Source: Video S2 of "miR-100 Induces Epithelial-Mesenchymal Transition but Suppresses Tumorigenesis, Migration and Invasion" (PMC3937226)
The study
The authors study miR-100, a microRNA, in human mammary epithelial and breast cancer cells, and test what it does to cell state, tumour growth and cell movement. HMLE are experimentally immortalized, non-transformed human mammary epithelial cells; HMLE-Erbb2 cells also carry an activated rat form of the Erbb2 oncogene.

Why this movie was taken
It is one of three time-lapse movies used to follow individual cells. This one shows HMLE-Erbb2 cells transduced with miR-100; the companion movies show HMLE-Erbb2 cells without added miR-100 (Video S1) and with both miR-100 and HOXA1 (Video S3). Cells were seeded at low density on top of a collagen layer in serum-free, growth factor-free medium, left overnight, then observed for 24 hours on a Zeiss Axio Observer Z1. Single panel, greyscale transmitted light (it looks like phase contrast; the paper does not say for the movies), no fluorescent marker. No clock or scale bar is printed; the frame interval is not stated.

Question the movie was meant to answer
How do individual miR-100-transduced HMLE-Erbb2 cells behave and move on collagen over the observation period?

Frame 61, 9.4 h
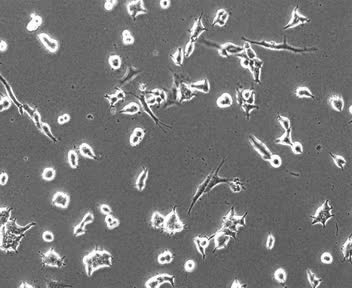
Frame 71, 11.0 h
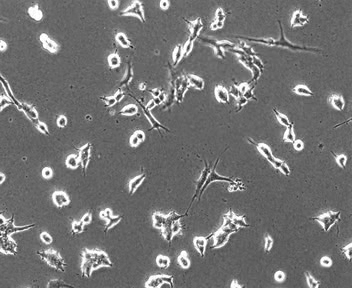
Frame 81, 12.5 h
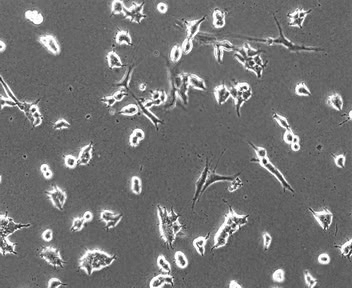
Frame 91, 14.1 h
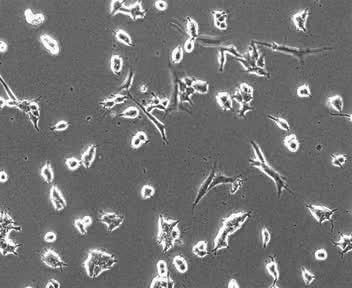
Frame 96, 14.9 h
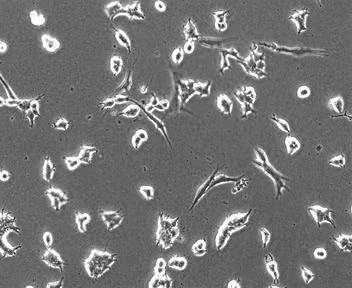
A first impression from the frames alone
Three neighbouring pairs each become a single outline and stay that way to the end. Frames: the right-hand pair of the former chain is lobed and compound at 9.4-11.0 h, then one spread polygon from 12.5 h. The left-hand pair is a round lobe plus an angular cell until about 13.6 h, a hooked body at 14.9 h, and a single teardrop or spindle from 17.3 h. The pair above them touches repeatedly, joins end to end by 15.7-17.3 h and reads as one elongated or oval body from 18.0 h. The notes stress contacts breaking and doublets failing to divide, but not repeated two-to-one resolution. Known from other work: weakly adherent mammary epithelial cells can enter one another by entosis, driven by cadherin and Rho-dependent contractility; cells can also fuse, fail late cytokinesis or compact tightly. Inference: any of these could apply. Bright internal lines in the polygon around 14-17 h favour two tightly apposed cells there. Some dumbbells may have been one cell throughout.

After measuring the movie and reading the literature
Touching cell groups tighten; true merging not shown
Of three small groups of touching breast cells, two keep a smooth shared outline to the end and one shows separate lobes again, and nothing in these unlabelled pictures shows that any two cells truly became one.

The first reader saw three neighbouring pairs each become one outline and stay so. That holds for two of three groups; that two cells became one is shown in none. The test that would decide, nuclear and membrane labels, does not exist for this film.

The movie is 31 exposures, each repeated five times, about 48 min apart. The right group goes from lobed to one spread polygon at about 12.8 h and remains so; two dark centres in its lower body at 8-9.6 h suggest it may have started as three cells. The upper pair touches from 11.2 h, keeps a waist until 17.6 h and shares an elongated outline from 18.4 h. The left pair speaks against the claim: after a compact phase at 14-18 h, a round lobe and a thin crossing body show again at 18.4 h, with an X-shaped outline at 19.2 h.

Neither the right nor the upper group lost covered area at any of four thresholds; the left dipped about 17% and ended 5-8% smaller. This is weaker than it looks. Objects that joined nothing varied 1.37-fold in area, so spreading could mask a lost cell. Bright lines inside the right polygon do not prove a cell border either: its interior is no brighter than that of other bodies of similar size.

What favours packing is the re-appearance of lobes in the left pair, and one neighbouring cluster that plainly held several cells before it took one smooth outline. A single outline is therefore not a cell count. Joins also occur in both companion movies. Those followed mostly split: 19/27 in S2, 30/34 in S1, 36/43 in S3. The detector counts mere contact, so the lower fraction in S2 is not evidence of a miR-100 effect. No clear lasting smooth pair was found in the companion crops.

The source paper uses the movies for speed. It shows E-cadherin loss in miR-100 HMLE cells, and large compact spheres of miR-100 HMLE-Erbb2 cells in another assay. The nearest paper opened describes neighbouring breast cells joining in collagen.

Seen: two lasting shared outlines and one that re-lobes. Inferred: tight packing or overlap, about 80%. Untested: adhesion molecule, cell number after joining, and any link to miR-100. Fusion, sister re-joining and simple shape change remain possible in the two lasting cases.

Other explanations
CELL FUSION in at least one group, about 5%. For: 2 of 3 outlines persist; a fused body could keep its area; internal lines are not diagnostic. Against: 1 of 3 re-lobes; no sign of a shared nucleus or cytoplasm can be seen either way.
FAILED LATE CYTOKINESIS / sister re-joining, about 8%. For: dumbbells are common; the left member of the upper pair was a dumbbell at 4.0 and 8.0 h and a single round outline at 11-14 h. Against: the two members of the upper pair began apart as separate bodies; no rounded mitosis precedes the joins at 48 min sampling.
ONE CELL THROUGHOUT in some 'pairs' (shape change only), about 5%. For: isolated bodies switch between angular, lined and ring forms. Against: the upper two are clearly apart at first; the left shows lobe-over-body overlap.
ENTOSIS / cell-in-cell, about 2%. For: left footprint fell about 17% for roughly 4 h with a round lobe over its partner, and entosis can reverse. Against: no vacuole or crescent host seen (not resolvable with certainty); about 1-1.5% in adherent culture by the review; E-cadherin lost in miR-100 HMLE, not shown for this exact culture, and other cadherins are possible.
FOCUS / vertical overlap: contributes to the left group at 14-18 h; not counted separately.
DUPLICATED FRAMES / compression: limit the evidence but cannot make outline changes lasting many distinct exposures.

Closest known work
NEAREST: PMC3972096 (passages opened): live human breast cells in collagen or Matrigel gels; neighbouring cells tend to join and structures merge over time. Same: breast cells joining in collagen. Differs: 3D gel, days, duct-like structures, no miR-100. Left as new: only that 2 of 3 inspected groups in one field of miR-100 HMLE-Erbb2 cells on top of collagen keep a shared outline; no new mechanism.
PMC3722483 (passages opened): review of cadherin-driven contact expansion and stabilisation; general mechanism, not these cells.
PMC9102690 (passages opened): entosis review; vacuole, rarity in adherent culture, possible release. Vacuoles not seen here.
PMC5505699 (passages opened): mitosis-driven cell-in-cell formation in adherent epithelial cells after Cdc42 depletion; labelled and confocal.
PMC5541689 (not opened, abstract): hybrids from spontaneous fusion of breast epithelial and cancer cells.

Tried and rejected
Internal bright lines as proof of two cells: rejected, right polygon 0.32-0.54 against 0.41-0.76 in other bodies. Footprint as proof against engulfment: downgraded, unjoined objects vary 1.37-fold; the one-cell yardstick (median 156 px) comes from a set with small fragments in it. Mask solidity: insensitive, the halo fills the waist. Interior intensity spread: 43-59 for the chain bodies, not discriminating. Automated never-split joins as fusion candidates: rejected, crops show several merely touching or crossing; some tracks were lost (3, 14 and 8) and late joins had little time to split. First tight crop cut the chain off, redone in a check.

